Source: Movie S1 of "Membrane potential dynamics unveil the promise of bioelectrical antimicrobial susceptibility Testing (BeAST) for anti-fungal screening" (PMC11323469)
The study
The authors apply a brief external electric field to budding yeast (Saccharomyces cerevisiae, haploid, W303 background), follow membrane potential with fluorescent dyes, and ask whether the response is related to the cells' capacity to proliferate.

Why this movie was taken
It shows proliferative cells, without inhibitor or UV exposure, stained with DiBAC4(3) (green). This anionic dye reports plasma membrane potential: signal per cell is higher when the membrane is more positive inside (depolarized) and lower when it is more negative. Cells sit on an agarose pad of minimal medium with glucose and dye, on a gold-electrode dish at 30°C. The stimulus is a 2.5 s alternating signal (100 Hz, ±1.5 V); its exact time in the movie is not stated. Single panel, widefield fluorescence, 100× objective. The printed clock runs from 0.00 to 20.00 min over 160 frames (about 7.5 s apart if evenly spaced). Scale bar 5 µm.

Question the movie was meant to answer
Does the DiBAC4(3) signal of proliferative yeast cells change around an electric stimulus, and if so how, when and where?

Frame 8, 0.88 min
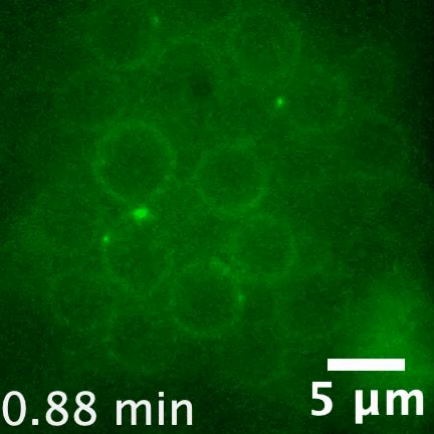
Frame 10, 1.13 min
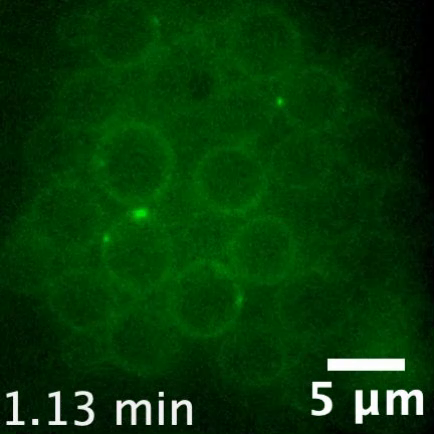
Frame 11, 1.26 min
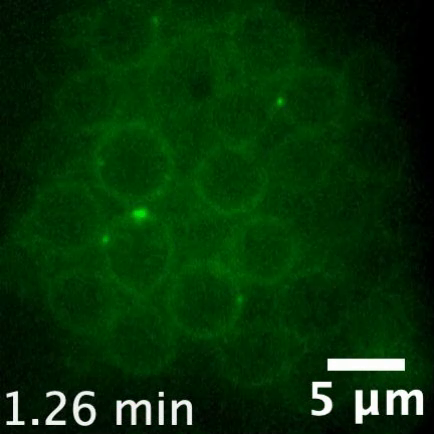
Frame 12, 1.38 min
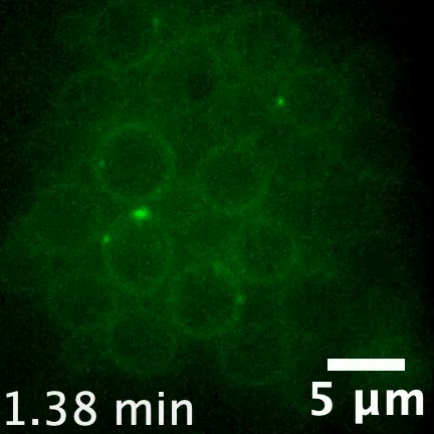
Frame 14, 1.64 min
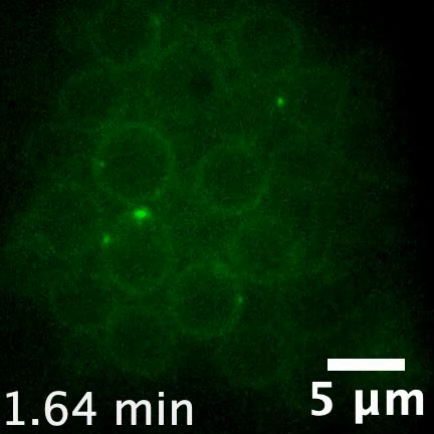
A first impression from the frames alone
Dye light in the medium collapses in one frame at about 1.1 min, before the cells' faster dye loss. Seen: between 1.01 and 1.13 min the cell-free edge loses about two thirds of its displayed light, while the cell group loses about 14% and keeps its rims. The group then fades faster than before the step. One additive loss, of medium or out-of-focus light lying over everything, could explain much of both figures. Known: DiBAC must cross the membrane to report cytosolic voltage, so an immediate extracellular loss is not a voltage readout. Inference: the pulse may change the dye solution itself, by electrode reaction, pH change or electrophoretic or adsorptive removal. That would lower the dye driving force and mimic hyperpolarization in the cells. Depletion of an anionic dye and the companion cation movies' medium drop would need one shared cause.

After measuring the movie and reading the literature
Dye light outside cells drops at electric pulse
In one movie, about when the short electric pulse should arrive, the glow of the dye outside a group of yeast drops in a single frame by more than the glow of the central cells, so part of what is read as a cell voltage response may be a change in the background light, though why it drops is untested.

The decisive tests could not be run: a pulsed dye-only pad, raw images, and a pulse log. What follows rests on one DiBAC movie.

Yeast stained with DiBAC4(3) received a 2.5 s pulse, and the later fall in dye light was read as hyperpolarization. DiBAC reports voltage by redistributing across the membrane, so a loss of light outside the cells is not itself a voltage signal.

Such a loss is there. Between frames 9 and 10, 6 of 6 cell-free margins lose 17-47 display units, against 9-10 in 4 of 4 central regions. Of 13 steps compared, this one is by far the most uneven in space, and the only clear case in which brighter areas lose less. That excludes a lamp change, and an even offset as the whole cause. The image does not shift or lose sharpness.

Some measurements pull the other way. A bright out-of-focus object at lower right lost most, rim contrast could be judged in only one of five cells, and three bright spots also dimmed. The first reader's 'two thirds' is a display figure for the right side; matched to Fig. 2B, the true step is perhaps 5-12% outside and 2-3% in the centre (inferred). The later fade is steeper for two frames, but not over the next six.

Timing suggests the pulse: the earlier paper on this rig fires after ten exposures, and Fig. 2B marks about 1.2 min. Cell-free areas change promptly in 3 of 3 other movies too, but none shows the medium losing more than cells. With ThT the cells lose as many units or more, TMRM is clipped to black, and the UV ThT movie is a log colour map in which exposed cells change more.

The best reading, about 50% likely, is that the pulse reduces dye light in the bath. Electrode chemistry can switch dyes off, and the rig's authors diluted buffer against electrolysis, but chemistry, stirring and adsorption were not tested. A thinner liquid film, blur from cells or an electrode effect remain open.

UV-exposed DiBAC cells show no step and later brighten, and ThT rises threefold, so hyperpolarization is not refuted. The prompt step is only about 10 of some 65 units that a central cell then loses. The paper plots cells only; two treated-cell DiBAC figures (S8, S9) were read as captions only.

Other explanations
1. Lamp or exposure change (<3%): bright regions should lose more; correlation was -0.35.
2. Uniform camera or display offset alone (<5%): losses range from 9-10 to 47 units. A uniform part under a gradient cannot be excluded.
3. Axial or liquid-film movement caused by the pulse (17%): no lateral shift or sharpness jump in S1, but film thickness was not measured and would darken margins with any dye.
4. Prompt loss from cells, including out-of-focus ones, seen as blur (17%): against it, margins lose more than the central cells and rim contrast held in the one informative cell. For it, the lower-right object lost most and S2 cells lose as many units as their medium or more.
5. Optical change at a nearby electrode (8%): fits the right-hand gradient; no electrode is visible in the crop.

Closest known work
Nearest: PMC6511025 (opened, passages; its SI not read), same electrodes and waveform in bacteria. Same: Mops reduced tenfold to suppress electrolysis, and mild pH change reported not to alter ThT intensity. Differs: no medium dye loss in the passages read. What is left as new: a prompt cell-free DiBAC loss at the presumed pulse, measured in one movie.
PMC6115633 (opened, passages): resorufin made non-fluorescent near a gold electrode. Differs: other dye, steady potential, no cells.
PMC12226343 (opened, passages): fluorophores, rhodamines included, dimmed by electrode potential. Differs: controlled potential on ITO.
PMC4677314 (opened, passages): pH changes at gold microelectrodes. Differs: 60 V pulses, no potential dye.
PMC8433414, PMC8838944 (abstract only): AC electroosmosis drives mixing at microelectrodes.

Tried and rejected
Lamp drop and uniform offset alone: rejected by the spatial map. Lateral shift and sharpness change: none in S1; axial or film change not excluded. Clipping: frame 10 left margins (25.8-31.2) are well above zero; later medium and S3 after the pulse are clipped and not used for size. Medium-first loss with ThT or TMRM: not established. Searches 24-28 and 31-33 found no report of medium dye loss with this rig; titles and abstracts of open papers only.

